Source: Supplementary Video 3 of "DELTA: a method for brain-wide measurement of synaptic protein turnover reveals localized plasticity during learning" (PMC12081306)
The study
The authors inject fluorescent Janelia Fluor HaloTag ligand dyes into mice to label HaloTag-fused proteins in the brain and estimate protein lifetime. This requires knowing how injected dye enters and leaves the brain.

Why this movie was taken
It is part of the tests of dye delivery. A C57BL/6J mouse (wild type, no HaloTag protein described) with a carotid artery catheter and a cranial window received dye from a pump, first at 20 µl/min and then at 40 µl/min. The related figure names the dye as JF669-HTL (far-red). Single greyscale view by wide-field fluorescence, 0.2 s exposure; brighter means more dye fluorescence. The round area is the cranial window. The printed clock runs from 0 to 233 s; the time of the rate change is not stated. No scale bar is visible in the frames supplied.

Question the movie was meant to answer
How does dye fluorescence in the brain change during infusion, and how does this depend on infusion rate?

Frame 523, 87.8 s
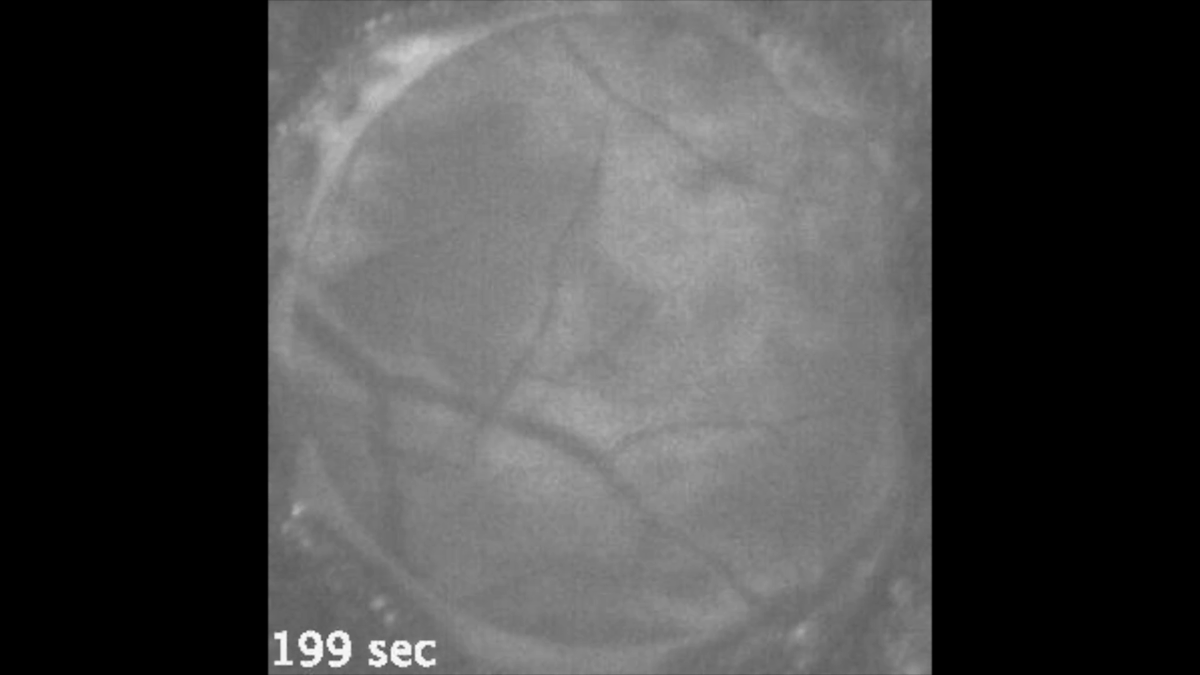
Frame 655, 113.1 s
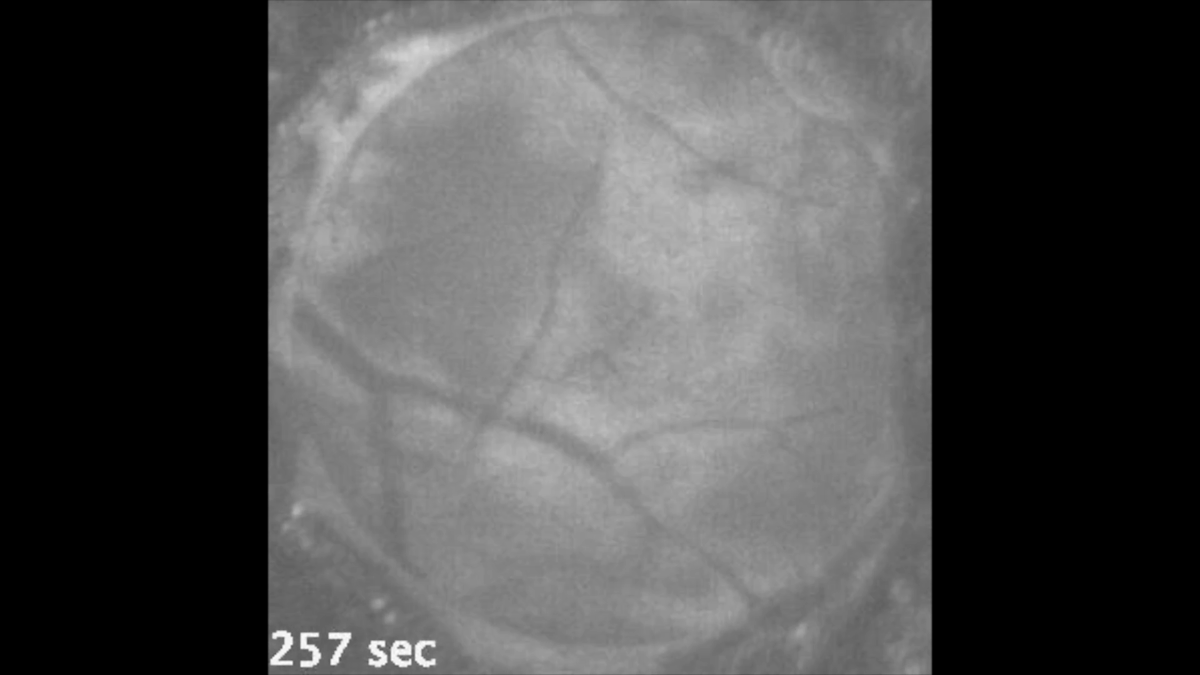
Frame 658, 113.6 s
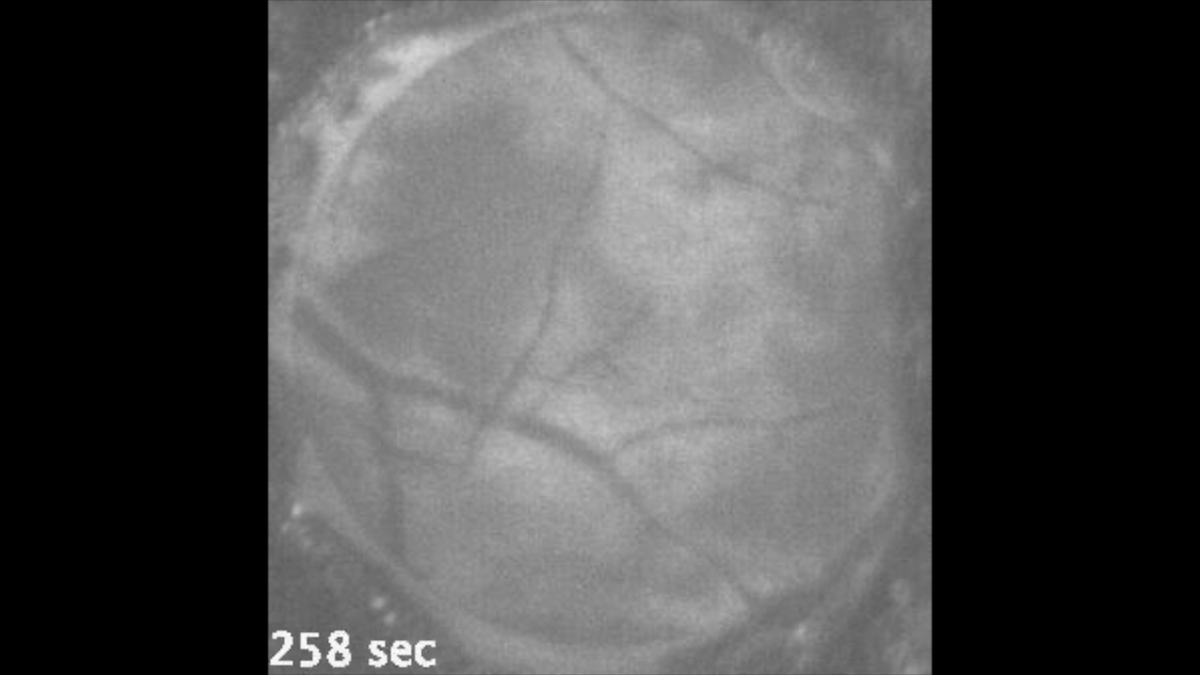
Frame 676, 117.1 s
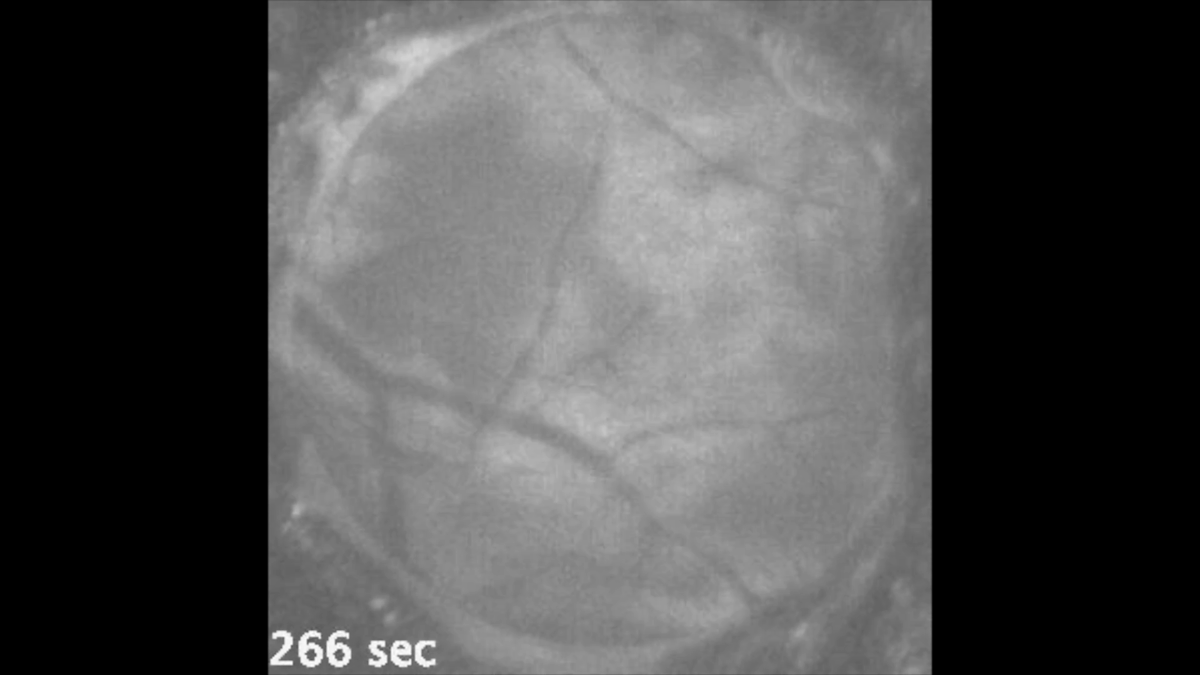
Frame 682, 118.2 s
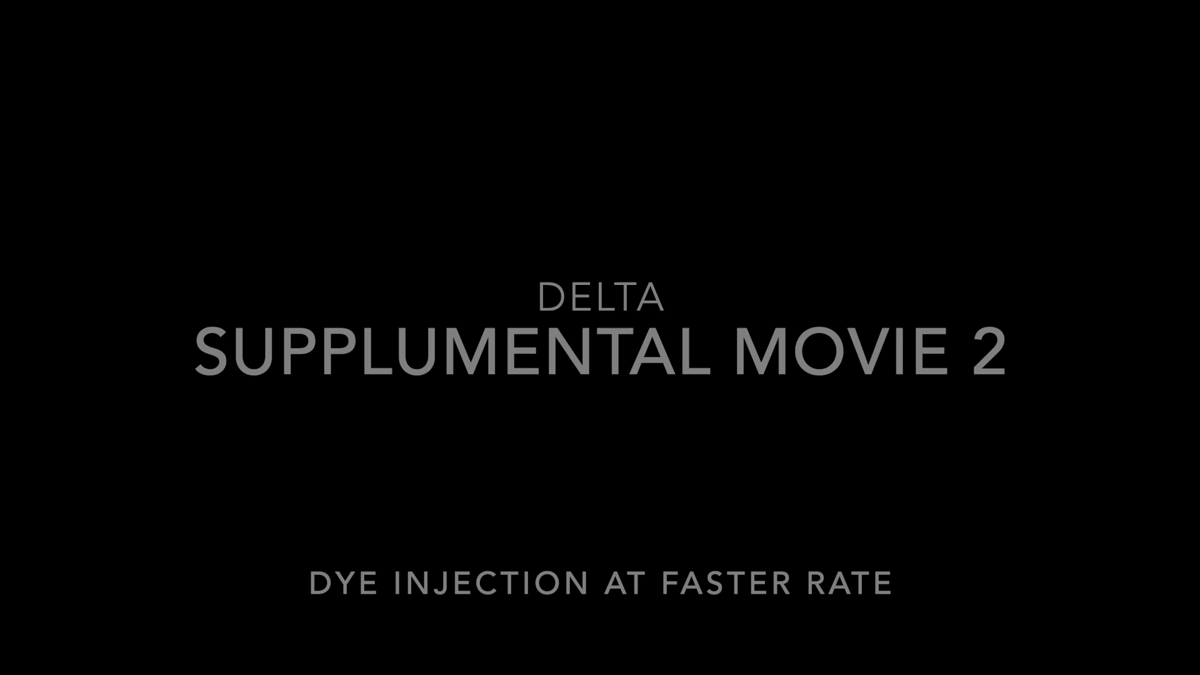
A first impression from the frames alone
A sharp supply border holds through both infusion rates, straight on one side and lobed on the other. Seen: the dim territory has an almost straight central edge that partly follows a thin pial vessel. Its edge toward the window rim is scalloped, with bright lobes projecting inward. Neither edge visibly moves from late in the slow infusion to the end of the fast one. Known: neighbouring arteries can meet at watersheds, and penetrating arterioles feed local columns of cortex. Inference: the lobes may be individual penetrating-arteriole domains at the limit of the dye-carrying supply, so carotid dye may draw a live map of a watershed. A fixed edge at twice the pump rate argues against the added flow pushing dye into the neighbouring supply.

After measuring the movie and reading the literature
Dye fills neighbouring brain patches at different rates
In one mouse, part of the visible brain surface took up dye pumped into the carotid artery about half as fast as its neighbour, and doubling the pump rate barely moved the border, but why the two parts differ is not known.

The cause of this border cannot be settled from the movie. There is one infusion movie of one mouse, with no flow map, no artery identification and no venous infusion for comparison, and one check I could run went against the simplest reading.

What is seen is solid in outline. While dye is pumped into the carotid, a dim territory fills at 0.47-0.50 of the bright patch's rate in 5 of 6 epochs. Before dye, tissue just inside and outside its border looks alike in 4 of 4 sections, which makes a film or uneven lighting unlikely. Slow and fast fill-rate maps correlate at 0.98. Comparing whole runs, the border shifts by less than 2 px in 5 of 5 strips, where an added 4 px shift is recovered in all five.

The first reader's description needs narrowing. The border appears well before frame 523. Its central edge bends and follows the vein loosely. Only two or three rim lobes exist. Small shifts of 1-2 px exceed the same-run noise, and comparing the earliest with the latest epoch only 1 of 5 strips stays under 2 px. So 'barely moves between the two pooled rates' is the claim I keep.

The proposed cause was a watershed between arteries. Unequal arterial delivery remains the best single account, at about 45%. A mouse injected behind the eye shows no such patch. Yet when the fast run starts, vessels inside the dim territory brighten at once, and the early excess rise there equals that of one bright patch, though not of two others. If this is dye in blood, the dim tissue may receive similar blood but have lower flow or take up less dye, which I put at about 40%. A poorly mixed stream of dye from the catheter is a further possibility, with precedent in rat. Reading the lobes as single arteriole domains is untested.

A border unmoved by pump rate weakly argues against added flow invading the neighbouring tissue, over 20-40 µl/min only.

The paper shows one averaged trace for this movie, from a manual region, and nothing I read describes the pattern. Live mapping of a carotid territory in mice is already done by MRI; what is left is an optical example. The deciding test is to infuse the same mouse by vein or through the other carotid, with a flow map of the same window.

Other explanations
1. Same dye in blood but lower flow or lower uptake in the dim tissue (or a leakier barrier in the bright tissue, from surgery or infusate). About 40%. For: vessels in the dim territory light up promptly, with an early jump similar to one bright patch. Against: baseline and vessels look ordinary, which does not exclude low flow. The paper's inflammation control was for another injection route.
2. Infusate streaming. About 20%, counted within unequal delivery. For: streaming and heterogeneous delivery are discussed for rat carotid injection (PMC4015060). Against: one might expect the pattern to change with pump rate; r = 0.98 between rates, but over a narrow, low range.
3. Overlying absorber, illumination or focus. About 5%. Against: baseline step at most 1.8 levels on a signal about 10 levels above the darkest vessels, 4 of 4 sections. This assumes baseline light comes from the brain, and the 6 baseline frames may already include first dye.
4. Rim lobes only: dura or edge tissue fed by the external carotid, about 35%. For: common-carotid contrast goes mainly outside the brain in rat. Against: lobe baseline matches the tissue beside it (104.8 on both sides).
5. Display artefact. Excluded as the cause of the border, which exists unclipped in both runs; it does explain extra sharpness late.

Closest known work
PMC6212512 (passages opened), nearest: real-time MRI during carotid infusion in mice. Same: the infusate marks a bounded territory, usable as a live map. Differs: MRI, iron-oxide contrast, 50-200 µl/min, rate titrated per mouse. Left as new: an optical view of a surface border, nearly unmoved between 20 and 40 µl/min, in one mouse.
PMC4015060 (passages opened): rat carotid injections by PET and angiography. Same: uneven delivery, with streaming discussed. Differs: no cortical border.
PMC6492185 (not opened; opening): human artery-specific territory mapping by MRI.
PMC6026131 (not opened; opening): mouse pial arteriole network and penetrating arterioles; anatomy only.

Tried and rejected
- First masks leaked outside the window (IoU 0.75-0.84); replaced by polygon-limited masks and strip fits with an injected shift.
- Single-epoch strip fits: I first took their several-pixel offsets for noise. The odd/even test does not support that for all strips, so I no longer claim early-to-late stability from them.
- Extrapolating the steady slope back to run start: rejected for the slow run, where accelerating uptake gives negative jumps (-3.2 in bright). For the fast run the direct early-rate excess is used instead; its size is uncertain.
- Saturated clearance as the cause of the border: not tested. The fast/slow ratio of 3.3-3.5 in both territories is noted only.
- Ten searches found no optical map of a carotid dye border in mouse cortex; several returned mostly unrelated papers, so this is weak evidence of absence.

